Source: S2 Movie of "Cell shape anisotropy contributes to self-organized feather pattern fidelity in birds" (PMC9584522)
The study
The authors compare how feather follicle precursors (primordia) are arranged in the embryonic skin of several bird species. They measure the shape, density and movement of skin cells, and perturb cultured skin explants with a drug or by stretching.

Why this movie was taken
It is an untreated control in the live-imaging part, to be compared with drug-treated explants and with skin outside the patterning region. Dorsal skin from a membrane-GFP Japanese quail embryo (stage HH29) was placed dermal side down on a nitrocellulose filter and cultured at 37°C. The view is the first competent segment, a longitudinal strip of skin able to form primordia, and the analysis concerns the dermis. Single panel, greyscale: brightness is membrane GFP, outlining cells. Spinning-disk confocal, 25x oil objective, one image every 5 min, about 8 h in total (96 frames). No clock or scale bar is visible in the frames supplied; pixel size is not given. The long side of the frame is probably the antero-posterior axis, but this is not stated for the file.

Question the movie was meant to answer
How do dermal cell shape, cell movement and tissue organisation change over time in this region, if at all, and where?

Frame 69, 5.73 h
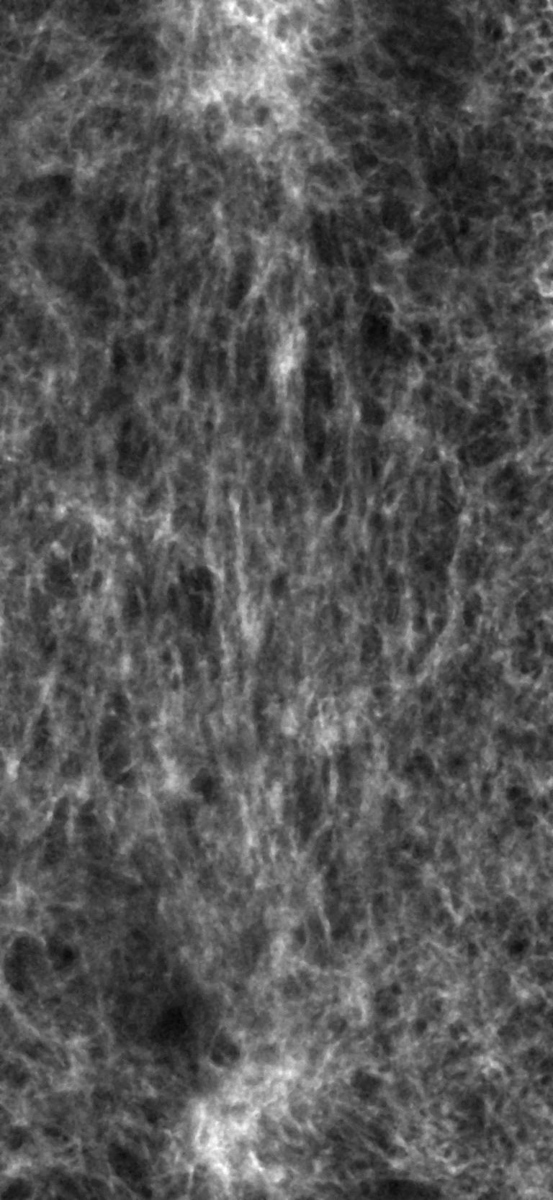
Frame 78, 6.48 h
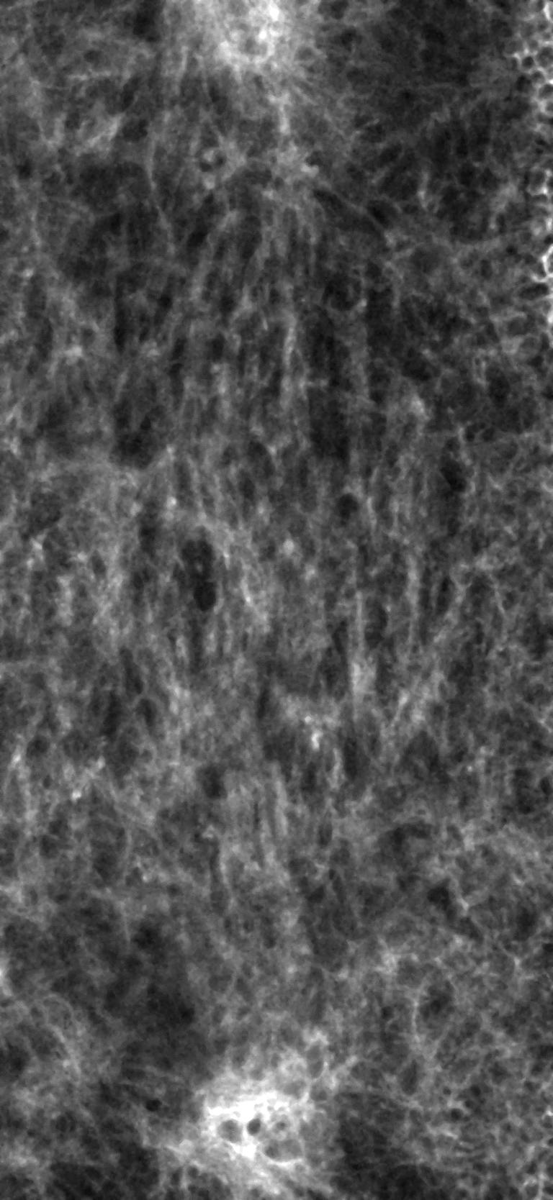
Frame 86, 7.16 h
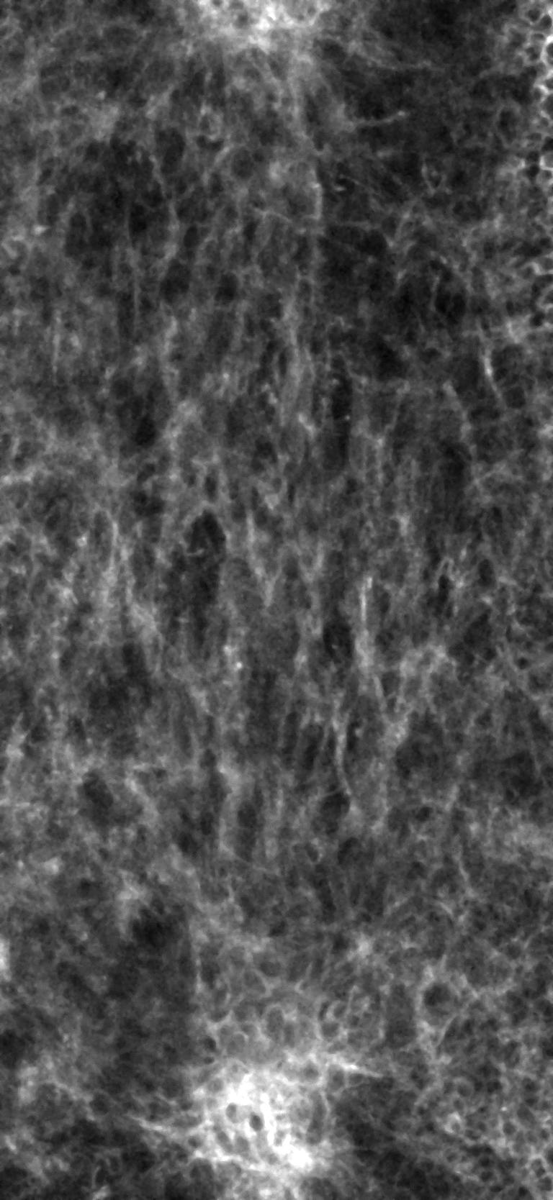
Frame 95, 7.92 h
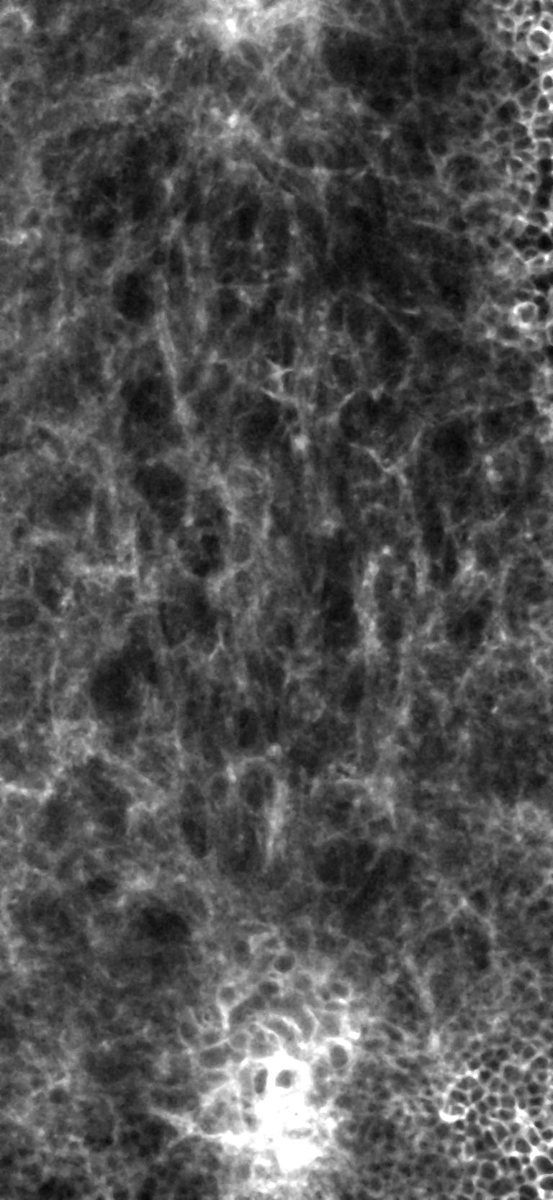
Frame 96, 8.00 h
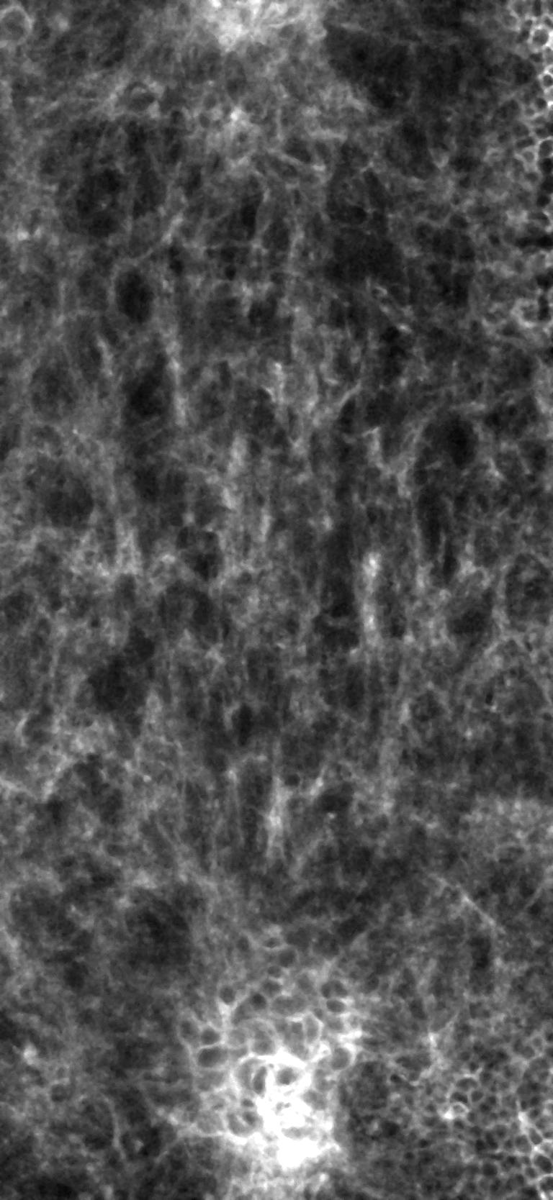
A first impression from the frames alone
A collar of large rounded cells appears in about half an hour on the visible central side of the core. Frames: at 7.24 h only a few rounded outlines border the core. By 7.75 h many large closed outlines are present, some bent into arcs, and they survive the small depth change between 7.92 and 8.00 h. This is fast relative to the preceding hours of aggregation. Inference: either dermal cells lose elongation abruptly as they jam against the core, or placode cells descend into the plane as the primordium domes. An asymmetric collar could also reflect early bud polarity, but the frame edge cuts the opposite side.

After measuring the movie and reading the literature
Round cells border a forming feather bud
In one movie, large round cell outlines build up over about two hours beside one forming feather bud, but because the depth of view also changes, the film cannot show whether cells round up or rounded cells come into view.

What this movie cannot settle comes first: it has one plane, no markers and a changing depth, so the cause of the round outlines is untested.

Feather buds start when dermal cells gather under the epidermis. The first reader saw a collar of large round cells appear within half an hour beside one gathering. The outlines are real at that one condensation: closed, sometimes paired or arched, in frames 88-96. An automatic count beside the core averaged 2.2 per frame in frames 57-68, 4.6 in 69-78, 8.1 in 79-86 and 10.5 in 87-96, while a neighbouring box stayed at 2.3-4.7. The build-up takes about two hours, not thirty minutes.

My leading explanation, at about even odds, is that the plane moves into the upper condensate as the bud domes or the explant shifts, exposing cells already round. The rise follows a focus step at frame 69, the upper primordium also gains round outlines at that step, and epidermis enters the corner from frame 92. Of 42 late tracks, 29 could be linked backwards, and 22 of 29 were already round at their earliest link.

Several measurements go against it. During frames 69-86 the collar count rises while the epidermal corner does not (rho 0.54 against 0.06), and with time removed the two are unrelated. Seven of 29 tracks were more elongated earlier. Uniform drift alone is therefore insufficient; local doming was not measured, and gradual rounding in place remains a serious rival at about 30%. The links are short, may join different cells, and do not clearly differ from the control box (9 of 11 round).

Epidermis cut by the plane is less likely but not excluded: collar interiors are about 1.6 times wider than corner epidermis, and fixed primordium epidermis is small-celled. Polarity cannot be tested at the frame edge.

It repeats in 0 of 2 other movies. The drug-treated one shows arcs and no rise, under different conditions; the other has no primordium. The upper primordium shows no late rise, but it leaves the frame. The paper's S20A control still shows similar round outlines.

The source paper already plots loss of dermal elongation in primordia, smoothed over 2.5 h; no passage read mentions a collar. Un-patterned dermis is isotropic too. Chicken work reports condensates turning to vertical movement; mouse condensate cells instead elongate. What is left as new is a two-hour count at one rim, of unknown cause, so I score it low.

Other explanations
1. Dermal cells lose elongation in place over 1-2 h, about 30%. For: local rise not matched by the epidermal corner or control box; 7 of 29 linked tracks (5 of 18 with at least 3 links) were more elongated and 11 of 29 smaller at the earliest link; the paper plots falling anisotropy in primordia. Against: the plane was moving, links may join different cells, and the control box gives 2 of 11 non-round at the earliest link, not clearly different; no rise in S3 or late in the upper primordium. An abrupt 30-min jamming event is against the counts.
2. Placode or basal epidermis descends into, or is cut by, the plane, about 12%. For: epidermis is in the same plane nearby. Against: interiors about 1.6x wider than corner epidermis; fixed quail primordium epidermis is small-celled. Size is not a marker, so the first reader's refuter (static epidermis cut by drifting focus) is only weakly disfavoured.
3. Mitotic rounding, about 5%. For: some paired outlines. Against: about 10 per frame over the last 50 min. Not tested with a nuclear marker.
4. Bud polarity: untestable, frame edge.
5. Saturation: below 1% of pixels; rejected. Remainder unassigned.

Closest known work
Nearest: PMC9584522 (source; passages and figures opened). Same: dermal anisotropy falls in quail primordia, and rounded outlines are visible in S20A. Left as new: only the 2-h count at one condensation rim and the width of the outlines; cause unknown.
PMC13226717 (passages opened): in chicken explants condensate movement turns from horizontal to vertical between 6 and 18 h and the bud protrudes; makes doming through a plane plausible; no rounded collar in the passages read.
PMC6107334 (passages opened): mouse hair condensate cells become elongated and convex, the opposite direction.
PMC10553821 (passages opened): mesenchymal cells often lose projections at division; relevant to the mitotic rival.

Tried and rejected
Saturation. Focus jitter or uniform drift as sole cause: no co-variation. Automatic back-tracking as proof either way: 13 of 42 tracks unlinked, links short. Upper primordium as replicate: leaves the frame, no late rise. Sector analysis for polarity: frame edge. First full-frame segmentation returned no output, replaced by checks. My earlier wording that no elongated-to-round sequence was caught was too strong: 7 of 29 tracks were more elongated earlier, though unverified. Size in micrometres not given: pixel size unknown.

